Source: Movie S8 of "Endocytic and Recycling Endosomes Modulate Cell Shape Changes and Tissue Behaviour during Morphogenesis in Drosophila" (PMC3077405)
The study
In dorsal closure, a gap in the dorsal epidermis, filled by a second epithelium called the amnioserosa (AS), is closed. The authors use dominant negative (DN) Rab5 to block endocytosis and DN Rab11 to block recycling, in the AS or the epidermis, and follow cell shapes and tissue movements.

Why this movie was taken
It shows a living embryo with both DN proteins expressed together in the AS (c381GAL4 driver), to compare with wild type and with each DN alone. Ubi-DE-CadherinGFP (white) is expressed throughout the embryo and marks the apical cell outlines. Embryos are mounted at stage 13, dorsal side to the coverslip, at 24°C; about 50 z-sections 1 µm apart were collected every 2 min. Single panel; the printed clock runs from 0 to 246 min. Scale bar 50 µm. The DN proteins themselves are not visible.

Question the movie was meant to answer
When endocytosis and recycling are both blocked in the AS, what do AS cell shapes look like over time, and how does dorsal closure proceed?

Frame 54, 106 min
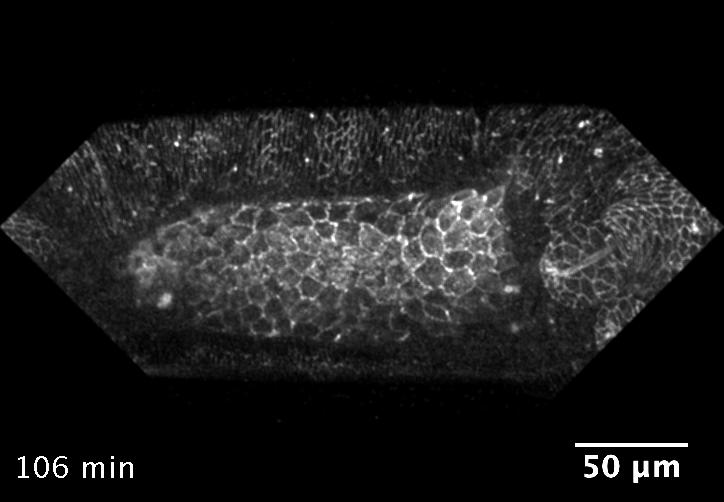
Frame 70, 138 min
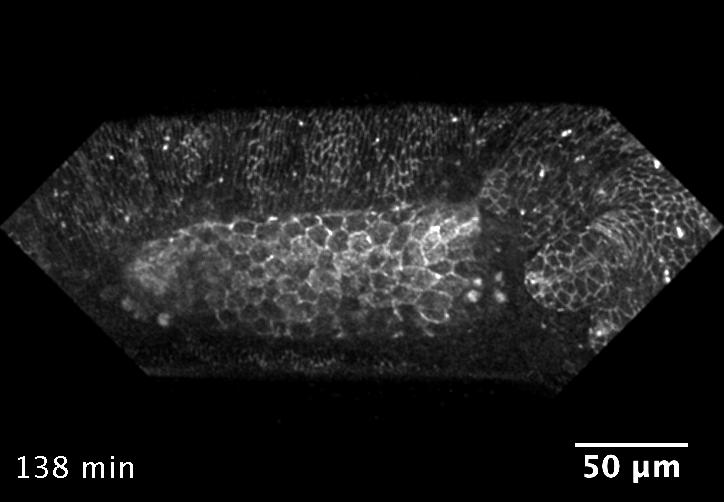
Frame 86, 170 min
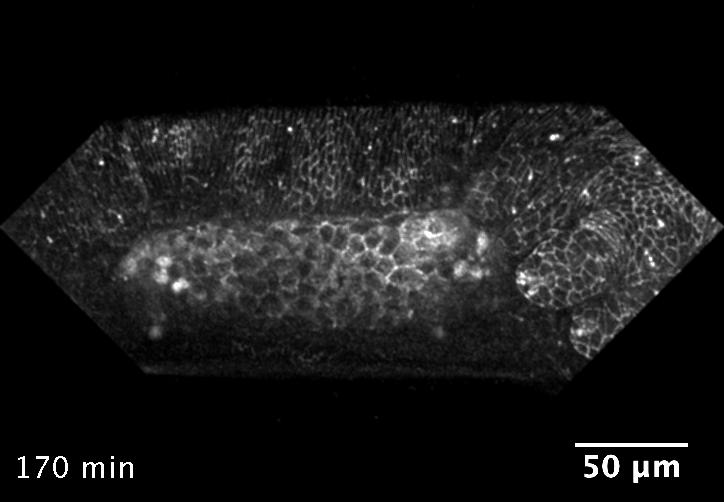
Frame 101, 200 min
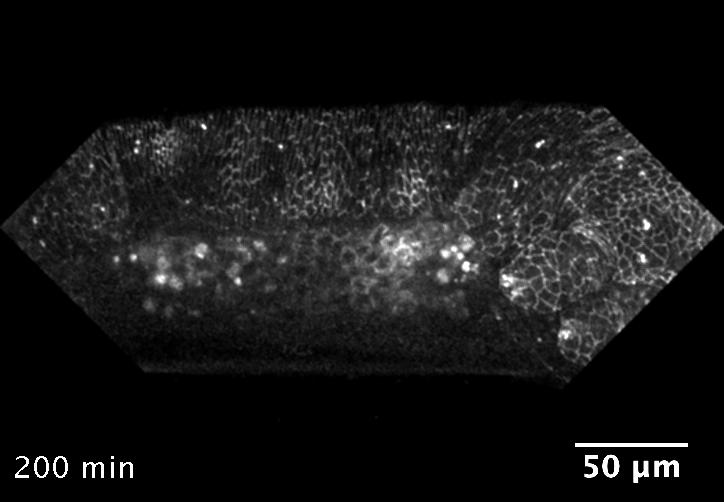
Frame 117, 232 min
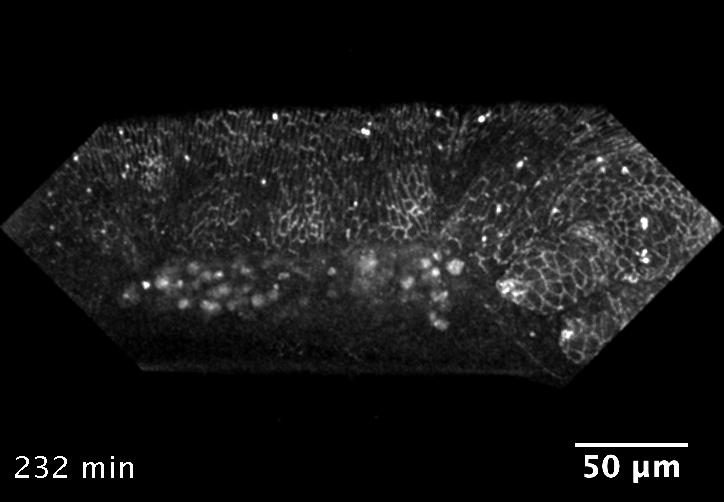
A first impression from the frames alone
AS outlines are lost in a head-to-tail order while the gap is still open. Seen: outlines are hazy at the tapered end by about 106-138 min. They give way there at about 182-188 min, then in the middle, and survive to about 216-224 min only next to the tail-side E-cadherin knot. Epidermal and tail outlines stay bright or sharpen, so bleaching or global defocus does not explain the loss. Known: AS cells normally shrink, internalise and die around and after closure. Inference: with both trafficking steps blocked, the AS may start ordered internalisation, junction breakdown or death before the flanks meet, so the AS programme would be uncoupled from sealing. Ordered sinking below the imaged depth is the main alternative.

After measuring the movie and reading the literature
Amnioserosa outlines vanish before the gap closes
In the single filmed fly embryo with two membrane-transport steps blocked, the temporary tissue on the back loses its cell outlines from both ends inward, over a longer stretch from the head side, while the skin gap still looks tens of micrometres wide; why it does so is untested.

First the limits. One double-DN embryo was filmed. The tests that would establish cause (z-stacks, a death reporter, stage-matched replicates) cannot be run here, and my automatic gap measurement failed in this movie. What follows is a description with an inferred explanation.

The amnioserosa normally stays a continuous sheet while it shrinks, is tucked under the fusing epidermis and dies. In Movie S8 its outlines are lost while the flanks look far apart. In a band following the upper leading edge, outline signal fell below 0.6 by about 160 min at x220-320, 198 min at x320-370 and 214 min at x370-420, while neighbouring epidermal outlines held or strengthened. Bleaching and global defocus are excluded.

"Head to tail" is too simple. The tail bin fell early, from 0.92 to 0.42 between 106 and 148 min, partly because the edge moves inward, and a lower threshold gives a non-monotonic order. The pattern is both ends inward, with a longer head-side front. At the head, over about 16 minutes, outlines distort, rents open and bright rounded bodies appear. In the middle the honeycomb dims and blurs while still regular, which fits sinking equally well.

In wild type (1 of 1) and AS>Rab11DN (1 of 1) outlines persist into a narrow seam. In both AS>Rab5DN movies outlines fade head side first with a residual gap of roughly 20-27 µm by eye, against roughly 30-40 µm here. The double block is therefore not required.

The source paper shows the late frames (Figure 6D), says closure fails, and does not describe the loss or its order. Its Figure S1 shows holes between amnioserosa cells with ubiquitous Rab11DN, and its cuticle table shows varied double-DN outcomes, so this embryo may not be typical.

The order is largely known: in normal embryos caspase sensor appears in the most posterior cells, then anterior, then the whole tissue before closure ends (PMC12402285). The simplest account is that this programme ran near its usual time in a slow-closing embryo. That is inference at about even odds; sinking, and trafficking-specific junction failure, remain open. What is left as new is small: outline loss at a wide gap, strongest in one double-DN embryo and milder in two Rab5DN embryos. The next tests are the z-stacks and a caspase reporter in stage-matched embryos.

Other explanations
1. Sinking below clear imaging depth as main cause (about 25%; probably contributes). For: AS-only blur and dimming, regular honeycomb in the centre, tilted embryo. Against: 50 µm of z collected; rents and fragmentation at the head.
2. Trafficking-specific junction failure or tearing (about 22%). For: the source's Figure S1 shows ubiquitous Rab11DN making holes between AS cells with less apical DE-Cadherin; PMC2763285 reports Rab11 loss fragments ectodermal adherens junctions and cites AS integrity defects in other Rab11 alleles. Against: AS-only Rab11DN closes with outlines intact; the paper reports AS DE-Cadherin unaffected by single DNs; PMC2763285 reports junctions not disrupted by altered Rab5. The combination is untested.
3. Bleaching, global defocus, scaling (<3%): epidermis holds or gains.
4. Bright bodies as yolk or hemocytes: open. Faint yolk-like spheres appear after AS loss in S7.

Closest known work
PMC12402285 (opened, passages), nearest: normal delaminations mostly anterior half and posterior canthi; caspase sensor on in the most posterior cells, then anterior, then whole AS before closure ends; tissue then internalised. Same: ends-first, with an anterior front. What is left as new: outlines lost at a wide gap, in one double-DN embryo and more mildly in two Rab5DN embryos.
PMC2763285 (opened, passages): Rab11 loss fragments ectodermal junctions; Rab5DN leaves junctions but impairs closure. Differs: ubiquitous or ectodermal, no double block, no AS end-stage order.
PMC3077405 (source, opened): shows the frames and AS holes in ubiquitous Rab11DN; does not describe the order.
PMC4718732 (abstract only): Crumbs mutants, AS-restricted junction disruption, different cause.
PMC3722180, PMC9553006 (abstracts only): adhesion-linked closure defects.

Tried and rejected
Automatic bright-body count: fires on leading edges and canthi in S1, S2, S3, S6, so no comparison claimed. Fixed horizontal band: mixes AS with the moving flank, used only for the both-ends pattern. Automatic outlined-zone width: works in S6 (80 to 12-16 µm, contrast still 2-6 at the last sample); in S2 and S3 shows drops such as 27 to 12 µm (S2 x440, frames 110-120) and 31 to 11 µm (S3 x440, frames 110-115) with falling contrast; in S1 widths are noisy (e.g. 76 µm at x280, frame 120) and only its high contrast is usable; in S8 it fails. It therefore neither confirms nor refutes the S8 gap width. Fixed-row kymographs of S1-S3 and S6 all taper from the ends, so tapering is not specific.

